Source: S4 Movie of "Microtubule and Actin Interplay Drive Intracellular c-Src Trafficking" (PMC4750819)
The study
The authors use live confocal imaging and biochemistry in cultured cells to ask how vesicles carrying the tyrosine kinase c-Src are moved, and what microtubules, actin and the small GTPase RhoB contribute.

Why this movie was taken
It is part of the set on RhoB and c-Src in living cells. A rat aortic vascular smooth muscle cell (A7r5 line) expresses GFP-RhoB (green, shows where RhoB is) and mCherry-Src (red, shows where c-Src is, including on endosomal vesicles). Both are expressed fusion proteins that report location, not activity. No drug treatment is stated for this movie. It is one two-colour panel, a cropped region of a cell, in a single confocal plane (spinning disk, 100x oil lens). The printed clock runs from 00:00 to 10:00, read as min:s; with 121 frames this is about 5 s per frame. No scale bar is visible in the first and last frames. The caption mentions white and yellow arrows, but none are seen in those two frames.

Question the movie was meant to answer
Where is RhoB relative to c-Src vesicles, and how do the two signals behave over time?

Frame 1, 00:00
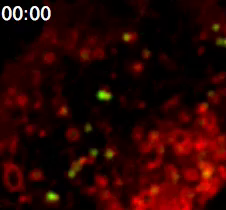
This vascular smooth muscle cell keeps part of its c-Src on endosomes. c-Src is a myristoylated kinase held on the cytosolic face of membranes, so the vesicles that carry it help set where it can signal. RhoB is a lipid-anchored GTPase found on endosomes and, in other cells, RhoB endosomes were reported to pick up inactive Src and activate it on the way to the plasma membrane, together with actin assembly (PMC6646525). Microtubule motors and actin could both move such carriers; neither filament system is labelled here. The movie asks whether RhoB stays with Src vesicles or joins and leaves them.

At the start, Src sits on many separate vesicles and crowds into one dense region, probably the perinuclear endosomal pool. Several larger vesicles carry Src as a rim around an unlabelled lumen, as expected for a protein on the limiting membrane. RhoB is more selective: it marks roughly a quarter of the separate Src puncta, overlapping them or touching one side. That could reflect a RhoB subdomain or a separate neighbouring vesicle, though sequential capture of the two channels could also offset moving vesicles. Two compact structures hold far more RhoB than the rest, yet their Src signal is at least that of a typical Src vesicle unless GFP light bleeds into the Src channel. The largest Src-rimmed vesicle shows no clear RhoB. RhoB therefore marks only some Src compartments; a single frame cannot show movement or exchange.

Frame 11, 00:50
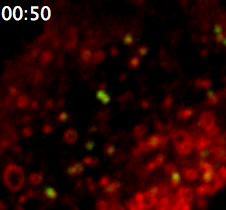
Over these 50 seconds most Src vesicles jostle and creep rather than run. This suggests tethering, or a brief balance of opposing forces, rather than sustained microtubule transport, but faster trips between frames could be missed. RhoB stays with some carriers as they shift: one Src vesicle in the sparse cytoplasm moves a short way with its RhoB patch still on one side. Other pairs are offset in different directions while barely moving, so capture lag alone is a poor explanation, and adjoining domains or docked vesicles fit better.

The RhoB signal on individual carriers is already changing. Inside the dense Src pool, a faint RhoB spot brightens about threefold from 00:25 and stays bright, while Src there rises less, as local recruitment or delivery would produce. In the sparse cytoplasm a small RhoB punctum loses most of its RhoB signal by 00:40, but its Src falls by nearly half as well, so drifting out of the thin focal plane explains at least part of that loss. The two-lobed RhoB-rich structure pivots without separating, and the largest Src-rimmed vesicle rounds up slightly, still without clear RhoB.

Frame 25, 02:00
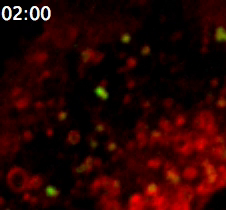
Apparent RhoB loss from a carrier can reverse within a minute, while the endosomes largely hold their positions. In the sparse cytoplasm, the punctum that faded at 00:40 stays traceable as a faint Src-bearing spot and regains RhoB from about 01:15, just as its RhoB-rich neighbour dims. On both puncta Src dims and brightens together with RhoB, though by less, so movement in depth is at least as likely as RhoB release and re-recruitment. Opposite changes in neighbours argue against bleaching or a whole-cell focus shift, but not against each vesicle moving on its own. Inside the dense Src pool, one RhoB spot stays compact until about 01:40, then drops by half within seconds and stretches along Src-rich membrane, as another nearby becomes clearer and persists. Src remains at the first site, which makes local RhoB redistribution more plausible there; no transfer is seen.

Carriers also change contacts. A RhoB-bearing pair lines up with a Src vesicle into an elongated group by 01:25, perhaps by docking. The largest Src-rimmed vesicle rounds further and abuts its smaller neighbour, but the two remain distinct, so this is contact rather than demonstrated fusion. The two-lobed RhoB structure persists, so RhoB is not lost everywhere.

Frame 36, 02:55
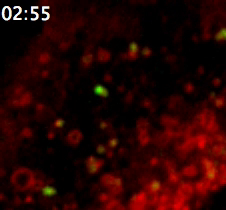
RhoB and Src carriers are now changing contacts in short hops between pauses. In the sparse cytoplasm, a Src vesicle shifts toward a RhoB-rich punctum between about 02:20 and 02:30. The punctum hops to meet it only after 02:45, and by 02:55 the two abut as distinct domains. Nearby, a RhoB-bearing vesicle and its Src-rich neighbour separate by 02:10, mainly because the neighbour shifts, and RhoB stays on the first, so contact need not mean merging. Elsewhere, a punctum carrying both proteins jumps between 02:35 and 02:45 without losing either. In companion movies of the same cell line, Src and RhoB carriers move beside labelled microtubules, so brief motor engagement is plausible; local actin pushing could also drive these hops, and neither can be distinguished here.

The elongated RhoB–Src group compacts into a rounder cluster and stays together, as docked or partly coalescing carriers would. The RhoB punctum that dimmed after 01:15 is bright again by 02:15, with its Src also returning, which fits a return into the focal plane. In the dense pool, one RhoB spot fades by about 02:30 and the stretched one weakens, while a neighbouring spot persists. This fits carrier-specific loss of RhoB, although Src membranes there also rearrange, so tilting or depth changes remain possible.

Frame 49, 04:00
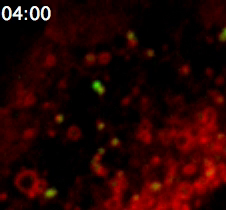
The RhoB-Src cluster in the sparse cytoplasm is loosening, which favours reversible docking over coalescence. A Src-bearing lobe stands out from the cluster by 03:15-03:30 and draws back by 03:40. The group then stretches into a curved chain by 03:50, with a RhoB punctum at its tip. That punctum was a separate neighbour: it dims after 02:55 and is almost lost at 03:30, but reappears close to the same place from 03:35 and meets the chain at 03:45-03:50. The tip is therefore most likely the same carrier docking, rather than newly acquired RhoB. The stretching implies pulling or pushing from outside the membrane, probably by motors or actin, though passive rearrangement is possible.

Elsewhere, the RhoB and Src domains that met at 02:55 separate slightly, then abut again after shifting together, as linked carriers might. Two Src vesicles come almost into contact, yet RhoB stays on only one, so proximity does not equalise their contents. The largest Src-rimmed vesicle still lacks clear RhoB. The hazy Src-bearing margin, probably the cell edge, has begun to draw inward since about 03:30, carrying its Src vesicles with it.

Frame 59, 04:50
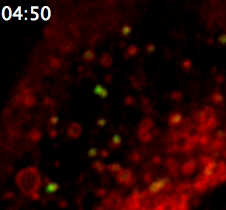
RhoB-bearing carriers are now detaching from Src-rich partners, so RhoB can stay with a small vesicle or domain as a group divides. The curved chain holds until about 04:25; by 04:35 its RhoB-rich tip is separate, and by 04:50 the rest is dispersed Src vesicles with weaker RhoB. Because the tip joined as a separate punctum, undocking is likelier than fission here. Another abutting pair parts between 04:35 and 04:50: the RhoB punctum leaves with some Src, while its Src-rich partner keeps little RhoB. Motors or actin could pull these partners apart.

In the dense pool, a RhoB spot and a neighbour become a continuous RhoB–Src streak by 04:25, which is narrow at 04:40 and thicker at 04:50. It may be a tubular endosome or aligned vesicles. At the pool's edge, a spot brightens in both proteins, fitting arrival into the plane better than RhoB recruitment alone.

The largest Src-rimmed vesicle widens by only about a tenth, and its lumen fills with Src signal, as its smaller neighbour stops being distinct after about 04:35. Fusion is possible, but a dimmer, less hollow profile fits a depth change better. The Src-bearing margin keeps drawing inward, so part of the cell is probably retracting.

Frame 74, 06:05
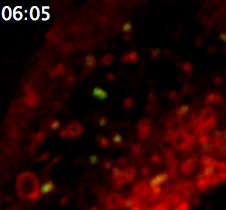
RhoB and Src carriers are still docking and parting without evening out their contents. The RhoB-rich tip that left the chain rejoins a Src vesicle by 05:15 and stays against it until about 05:50, when the two partly overlap. By 06:05 a RhoB punctum, probably the same one, stands well apart, while the Src vesicle keeps only a trace of RhoB and lies near a different carrier that holds both proteins.

In the dense pool, the RhoB-Src streak bends at 05:00, pivots by 05:15 and stays continuous, favouring one elongated endosome over aligned vesicles. Its RhoB share rises around 05:30-05:50, then falls as a Src-rich lobe appears beneath.

The largest Src vesicle regains a crisp rim, so a depth change explains its earlier dim profile; fusion with its neighbour remains unproven. A Src strand briefly bridges toward the RhoB-rich body at 05:15, and that body abuts the rim by 06:05, yet the rim gains no clear RhoB. Nearby, slender Src profiles at 06:05 may be tubules or fast-moving vesicles, perhaps drawn along microtubules. The Src margin has now moved inward by roughly one diameter of the largest vesicle in places, while the dense pool's far border recedes the opposite way, so the field is narrowing rather than drifting.

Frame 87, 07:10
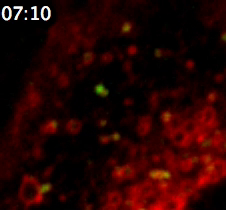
The Src vesicle in the sparse cytoplasm changes RhoB partners. The RhoB punctum it parted from by 06:05 is almost lost at 06:10, by RhoB release or leaving the plane. From about 06:40 the vesicle instead closes on the other nearby carrier, which holds both proteins, and the two are joined by a faint bridge at 07:10. Each keeps its own mix, so contact still does not equalise their contents. A two-lobed Src body, with a weak RhoB patch on one lobe only, resolves into two vesicles by 06:30-06:40, and the patch stays with its lobe.

Nearer the margin, a punctum carrying both proteins is joined at about 07:05 by a small Src vesicle and by Src membrane trailing beside it, forming a compact body with RhoB at one end by 07:10. This looks like assembly by docking.

The RhoB-Src streak in the dense pool stays joined as it thins at 07:00 and swings by 07:10, with RhoB concentrated at one end. This fits one elongated endosome with a RhoB subdomain, though aligned vesicles are not excluded.

The largest Src-rimmed vesicle changes from round to teardrop-shaped by 06:40-06:50 and stays so. Motors or actin may be pulling it, but neighbours or tilting could also deform it. Its docked RhoB body still passes no clear RhoB to the rim.

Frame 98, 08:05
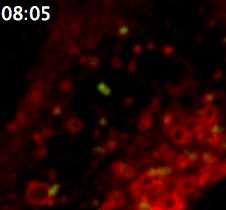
A RhoB-bearing group near the margin is drawn out and comes apart. The body that was compact at 07:10 becomes a long Src strand by 07:20 with RhoB at its tip, turns beaded by 07:30 and partly reconnects at 07:45. By 08:05 the tip has moved off carrying both proteins, leaving two Src-rich pieces behind. Because the body had only just formed from neighbouring carriers, separation of docked vesicles is likelier than fission of one tubule, although the strand could include a real tubule. Motors or actin could supply the pull.

RhoB is not a visible requirement for movement: a Src vesicle with no detectable RhoB advances in one direction in two hops, around 07:20-07:30 and 07:45-07:55, suggesting intermittent motor engagement.

The Src vesicle bridged to a two-protein carrier at 07:10 pulls away as a thin strand by 07:20. The carrier stays behind and is almost lost by 08:05, with Src and RhoB fading together, which fits leaving the plane better than RhoB release.

The largest Src vesicle loses its teardrop shape, so that deformation was reversible, and begins to shift inward with its RhoB body still attached. The body elongates without clearly passing RhoB to the rim. The vesicle's shift follows the continued inward movement of the Src margin.

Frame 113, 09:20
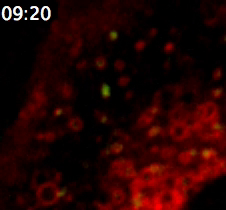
The long-lived RhoB-Src streak in the dense Src pool collapses to a compact spot, but not smoothly. It is intact at 08:20, weakens and blurs by 08:30-08:45, returns to full length at 08:50, and is a compact, Src-bearing spot at one end for most of 08:55-09:20. Regaining its length within five seconds points to an elongated endosome tilting or shifting in depth; retraction of a tubule, or RhoB leaving one part, may still have shortened it afterwards. Nearby, a faint RhoB spot strengthens from 08:25, more than doubles by 08:45 and holds that level on Src-rich membrane whose Src rises much less, consistent with recruitment or delivery, though no transfer is seen.

A carrier bearing both proteins reaches the side of a Src-rimmed endosome by 08:40, stretches there at 08:45-08:50, then moves away toward the sparse cytoplasm. Its cargo stays together in transit, probably under motor or actin force.

The largest Src vesicle moves inward by about half its own diameter and its RhoB body travels with it, so the two are probably linked. The body dims by more than half between 08:05 and 08:15 and stays dim, while the rim remains RhoB-poor, so its RhoB has not visibly passed to that membrane; release or tilting is likelier. The two-lobed RhoB structure merely pivots, still stable.

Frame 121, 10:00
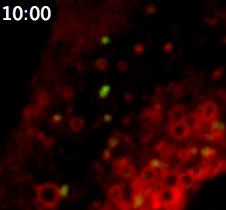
RhoB and Src carriers are still exchanging partners, and some RhoB "loss" is proving reversible. The RhoB body docked on the largest Src vesicle brightens again by 10:00 while the rim stays RhoB-poor. Its earlier dimming was therefore not permanent; tilting or movement in depth explains it readily, but renewed recruitment is not excluded, because Src beside it barely changed.

In the dense pool, a carrier of both proteins narrows at 09:25, then loses visible RhoB by 09:35-09:40 and Src by 09:55. Leaving the plane probably explains this, although RhoB could have dissociated first. The compact remnant of the long-lived streak brightens by 09:35 and shows a tail at 09:45-10:00, with RhoB concentrated at one end, as in an elongated endosome with a RhoB subdomain. At the pool's edge, a joined pair resolves into two spots, each carrying both proteins. In the sparse cytoplasm a RhoB punctum appears at about 09:20, moves quickly until 09:35, pauses, and is gone by 10:00, a short run probably driven by motors or actin.

Across the ten minutes, RhoB repeatedly associates with a subset of Src carriers, sometimes travelling with them, without marking all Src membrane. Over the same time the Src-bearing margin has drawn inward by about one to one and a half diameters of the largest vesicle. What drives either movement remains untested here.

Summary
C-Src and RhoB are both lipid-anchored to membranes, so the endosomes carrying them help set where they act. This smooth muscle cell holds Src on scattered vesicles, on large rimmed endosomes and in a dense, probably perinuclear pool. RhoB marks a minority of these membranes, often as a patch on one side. At first carriers mostly jostled in place (00:00-02:00). They then hopped between pauses, docked and parted: a RhoB-Src cluster compacted by 02:55, formed a chain with a separate RhoB punctum by 03:50 and dispersed by 04:50. One Src vesicle docked with that RhoB punctum (05:15-05:50), lost it, then docked with a different RhoB-Src carrier (06:40-07:10) and left it by 07:20, without evening out its contents. A RhoB-tipped group assembled by 07:10, drew into a strand at 07:20 and had come apart by 08:05, more likely by undocking than by fission. In the dense pool, a long-lived RhoB-Src streak (04:25-08:20) blurred, returned to full length at 08:50 and was compact from 08:55. From about 03:30 the Src-bearing margin also drew inward. Motors and actin probably supply these forces, but neither was labelled or perturbed.

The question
The movie answers partly. RhoB overlaps or adjoins a subset of Src vesicles throughout (00:00, 02:55, 04:50, 10:00), and some carriers move with both proteins (02:35-02:45, 08:40-09:20). Many Src membranes lack clear RhoB. Even the most RhoB-rich structures carry ordinary amounts of Src signal, unless GFP light bleeds into the Src channel. Over time RhoB spots brighten and fade independently of one another (00:25-02:00, 08:25-08:45). On several puncta, however, Src dims and returns with RhoB (00:40-02:15, 08:05), so movement in depth accounts for part of this. The best cases for local RhoB change are spots in the dense pool where RhoB changed far more than Src (00:25, 01:45, 08:25-08:45). RhoB signal across the field also falls by about half while Src barely falls, so bleaching makes late RhoB losses harder to read. The movie does not show whether RhoB drives Src transport, and a Src vesicle without detectable RhoB still moves in hops (07:20-07:55).

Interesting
1. A RhoB body meets the largest Src-rimmed endosome by 06:05 and remains there at 10:00, yet the rim gains no detectable RhoB. Before contact the vesicle moved while the body stayed put; after about 07:05 the two moved inward together by nearly one vesicle diameter. This suggests a lasting tether between distinct compartments without membrane mixing, though general retraction could carry both. Confidence in the lack of visible transfer is moderate to high, and in the contact moderate. Test with volumetric super-resolution, correlative electron microscopy and photoactivated RhoB.

2. Src-rimmed profiles with open lumens become more numerous in the dense pool, from about 7-9 before 01:30 to 12-15 after 08:30. The largest vesicle, in contrast, becomes rounder but keeps nearly the same mean radius, so it gives no evidence of swelling. New lumens could reflect fusion, fluid uptake, Src overexpression, light stress, or membranes moving into focus. Confidence is low to moderate. Test with z-stacks, fluid-phase dextran, Rab5/Rab7 markers, lower light and endogenous tagging.

3. The hazy Src-bearing margin moves inward by about one to one and a half diameters of the largest vesicle, mostly after 03:30, and carries its Src vesicles with it. The dense pool's far border recedes in the opposing direction, while the two-lobed RhoB structure between them stays nearly in place. Stage drift cannot do this; local retraction or contraction of the cell is likely. Part of the carriers' slow inward creep may therefore be cell movement rather than vesicle transport. Confidence is moderate to high for the movement, low for its cause. Test with a membrane marker, whole-cell imaging and myosin II inhibition.

